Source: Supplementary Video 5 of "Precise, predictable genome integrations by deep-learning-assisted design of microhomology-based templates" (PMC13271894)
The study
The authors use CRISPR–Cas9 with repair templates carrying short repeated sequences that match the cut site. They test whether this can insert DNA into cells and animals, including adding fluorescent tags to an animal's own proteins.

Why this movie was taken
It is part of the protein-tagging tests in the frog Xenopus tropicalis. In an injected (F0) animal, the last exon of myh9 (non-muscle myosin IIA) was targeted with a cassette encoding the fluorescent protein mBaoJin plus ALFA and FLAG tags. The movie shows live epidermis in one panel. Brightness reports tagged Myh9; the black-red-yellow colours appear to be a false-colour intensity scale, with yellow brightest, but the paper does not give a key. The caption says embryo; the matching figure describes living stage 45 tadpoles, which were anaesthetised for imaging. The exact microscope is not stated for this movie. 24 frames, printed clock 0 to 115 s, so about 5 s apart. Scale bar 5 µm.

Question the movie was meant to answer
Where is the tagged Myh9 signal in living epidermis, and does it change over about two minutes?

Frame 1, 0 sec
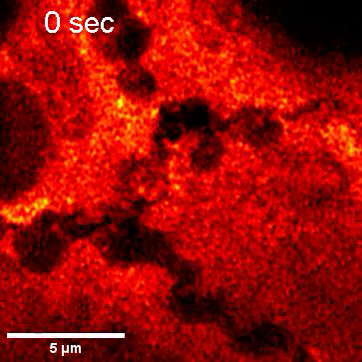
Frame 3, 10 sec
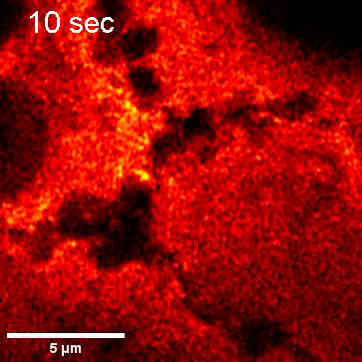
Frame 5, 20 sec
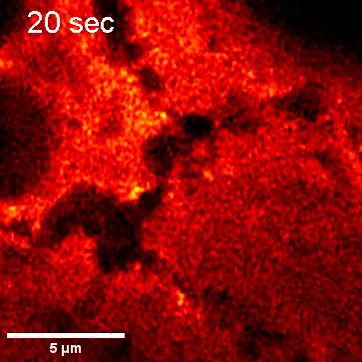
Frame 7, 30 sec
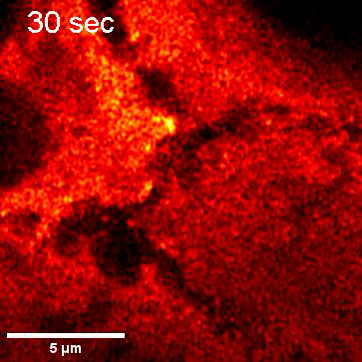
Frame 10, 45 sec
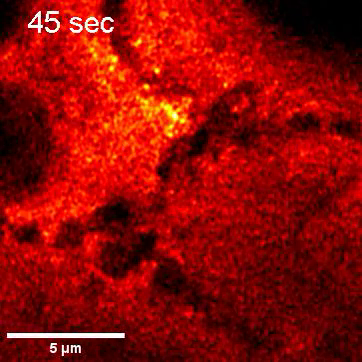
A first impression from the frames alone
Gaps between territories open, close and merge within 5-10 s in apparently intact tadpole skin. Seen: rounded Myh9-poor spaces at 0 s become a broad hollow by 10-15 s. The hollow is then split and partly filled, spaces reopen at shifted positions from 60 s, and they merge into clefts nearly 4 µm long by 115 s. They lie along lines separating territories, while the probable nucleus barely changes. Known: pressurised fluid can form transient microlumens at cell-cell contacts in embryos, and epithelial cells can extend lateral or basal protrusions beneath sealed apical junctions. Inference: the plane may cut a lateral space where margins continually peel and re-attach without breaching the barrier. The background does not mention such behaviour. Vesicles, or a folded boundary moving in depth, could look similar.

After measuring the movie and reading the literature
Myosin-poor pockets between tadpole skin cells remodel fast
In one film of living tadpole skin, dark pockets one to two micrometres wide along cell borders swell, merge and close within tens of seconds, and two of the three followed to closure had bright myosin at the site as they shut, but no marker shows whether they are fluid between the cells.

The tests that would show what these pockets are (membrane marker, fluid tracer, z-stack, unstressed control) cannot be run on this movie, and no second movie shows the same tissue. What follows is one field in one animal.

A tadpole's skin must stay sealed against fresh water, so its cell borders are usually pictured as stable. Here dark, Myh9-poor pockets lie along the borders and change within seconds. That is real: overlap between gap maps falls from 0.55 after 5 s to about 0.25 after 30-50 s, against 0.085 for shifted maps. Of 43 micrometre tiles that open, 33 switch state at least twice. Of four pockets followed, three closed or nearly closed; one grew from nothing at 55 s to a 1.74 um disc at 80 s and had almost vanished by 115 s. Frames are not repeated or spliced.

The most likely explanation is local widening of the space between lateral membranes, about 55%. The pockets line up on borders here and in the Fig. 4c overview, and one opens in-plane to the seam. Some bulge roundly into a cell like inverse blebs. In two of three closures Myh9 gathered at the site: enriched area rose from 0.06 to 1.26 um2, and from 0 to 1.42 um2. Squeezing by myosin would fit, but the evidence is mixed. The second focus lies to one side and peaks after closure. A Myh9-rich patch preceded the opening of one pocket. Across all edges rim brightness does not predict closure, and goes instead with recent opening.

The first reader's 'peeling and re-attaching without breaching the barrier' is untested. Depth motion contributes: the nuclear outline shifts about 0.5 um and total gap area follows it (r=-0.53). One rigid shift does not explain the gap maps, but a tilting folded border might. One pocket is nearly closed in-plane, so vacuoles remain possible. Stress from mounting, anaesthetic or laser is uncontrolled.

The paper prints part of this. Its stills resemble movie 90-105 s in mirror image and are described as actomyosin dynamics within boundaries; the gaps are not discussed in the passages read. The nearest paper opened reports gaps that fuse and split in Xenopus gastrula explants. Inverse blebs that recruit myosin are described in endothelium. Inverse blebs in mouse blastocysts and hydraulic fissures in injured zebrafish epidermis are known to me here only by citation. What is left is a new setting, living tadpole epidermis with its own tagged myosin, for a known kind of behaviour.

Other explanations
1) Deep, folded or interdigitated border moving through one confocal plane, about 23% as the main cause. For: nuclear outline and brightness change; total gap area correlates with nuclear profile (r=-0.53). Against: pockets open and close with different timing; frames with matching nuclear profile do not share gap maps much better (Jaccard 0.284 v 0.269 at 20-40 s, 0.257 v 0.253 at 40-70 s; 0.347 v 0.299 at 70-115 s but only 4 matching pairs). This speaks against one rigid shift, not against local tilting.
2) Vacuoles, granules or macropinosomes near borders, about 14%. For: pocket A nearly closed in-plane; round dark spots beside borders in Fig. 4c. Against: arrangement on seams, irregular merging clefts, B open to the seam.
3) Unlabelled processes or blebs of non-expressing cells in a mosaic F0 animal, about 6%. For: edited animals can be mosaic. Against: all territories in view are labelled and the pockets occur on several borders.
4) Noise, display scaling or duplicated frames, under 2%.
Across 1-3: mounting, anaesthetic, laser or osmotic stress may cause the opening; not testable here.

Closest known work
Nearest opened: PMC12448319 (passages). Xenopus gastrula prechordal mesoderm explants; gaps between cells fuse and split live; gap shapes last about 1 min at 1 frame/min; explained by matrix buckling, with no consistent F-actin change at kinks. Same: frog, dynamic gaps that merge and split. Different: non-epithelial explant, gastrula, slower sampling, no tagged myosin. Left as new here: live differentiated tadpole epidermis, 5 s sampling, endogenous Myh9, and 2 closures with a focus. It also cites Schliffka 2024 (inverse blebs, mouse blastocyst; not opened) as spherical and driven by interstitial pressure.
PMC9944300 (opened): inverse-bleb model for Schlemm's canal cells; inflation, then myosin II recruitment. Same: rounded invagination with a myosin shell. Different: endothelium under perfusion; shell may stabilise the bleb; lives of minutes or more; not at cell-cell borders.
PMC10656516 (opened): microlumens between adhering lipid vesicles after osmotic shock; blisters fuse and collapse; no cells. It cites Kennard 2023, hydraulic fissures in injured zebrafish basal epidermis (not opened): nearest tissue, so novelty against it is not tested.
PMC6485462 (Gebala 2016, angiogenesis): tried, not available.

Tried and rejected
Rim Myh9 as a general predictor of closure: not supported (rho 0.033 +/- 0.032). Exchange of gap area between upper and lower seams: not significant. One rigid focus shift as the sole cause: not supported. Median edge speed as evidence: equal to nuclear-edge jitter. Darkness as proof of extracellular fluid: rejected, because the dark corner, a probable nucleus in Fig. 4c, reads 0-2. Ten literature searches returned no report of this in tadpole skin; the collection is incomplete.

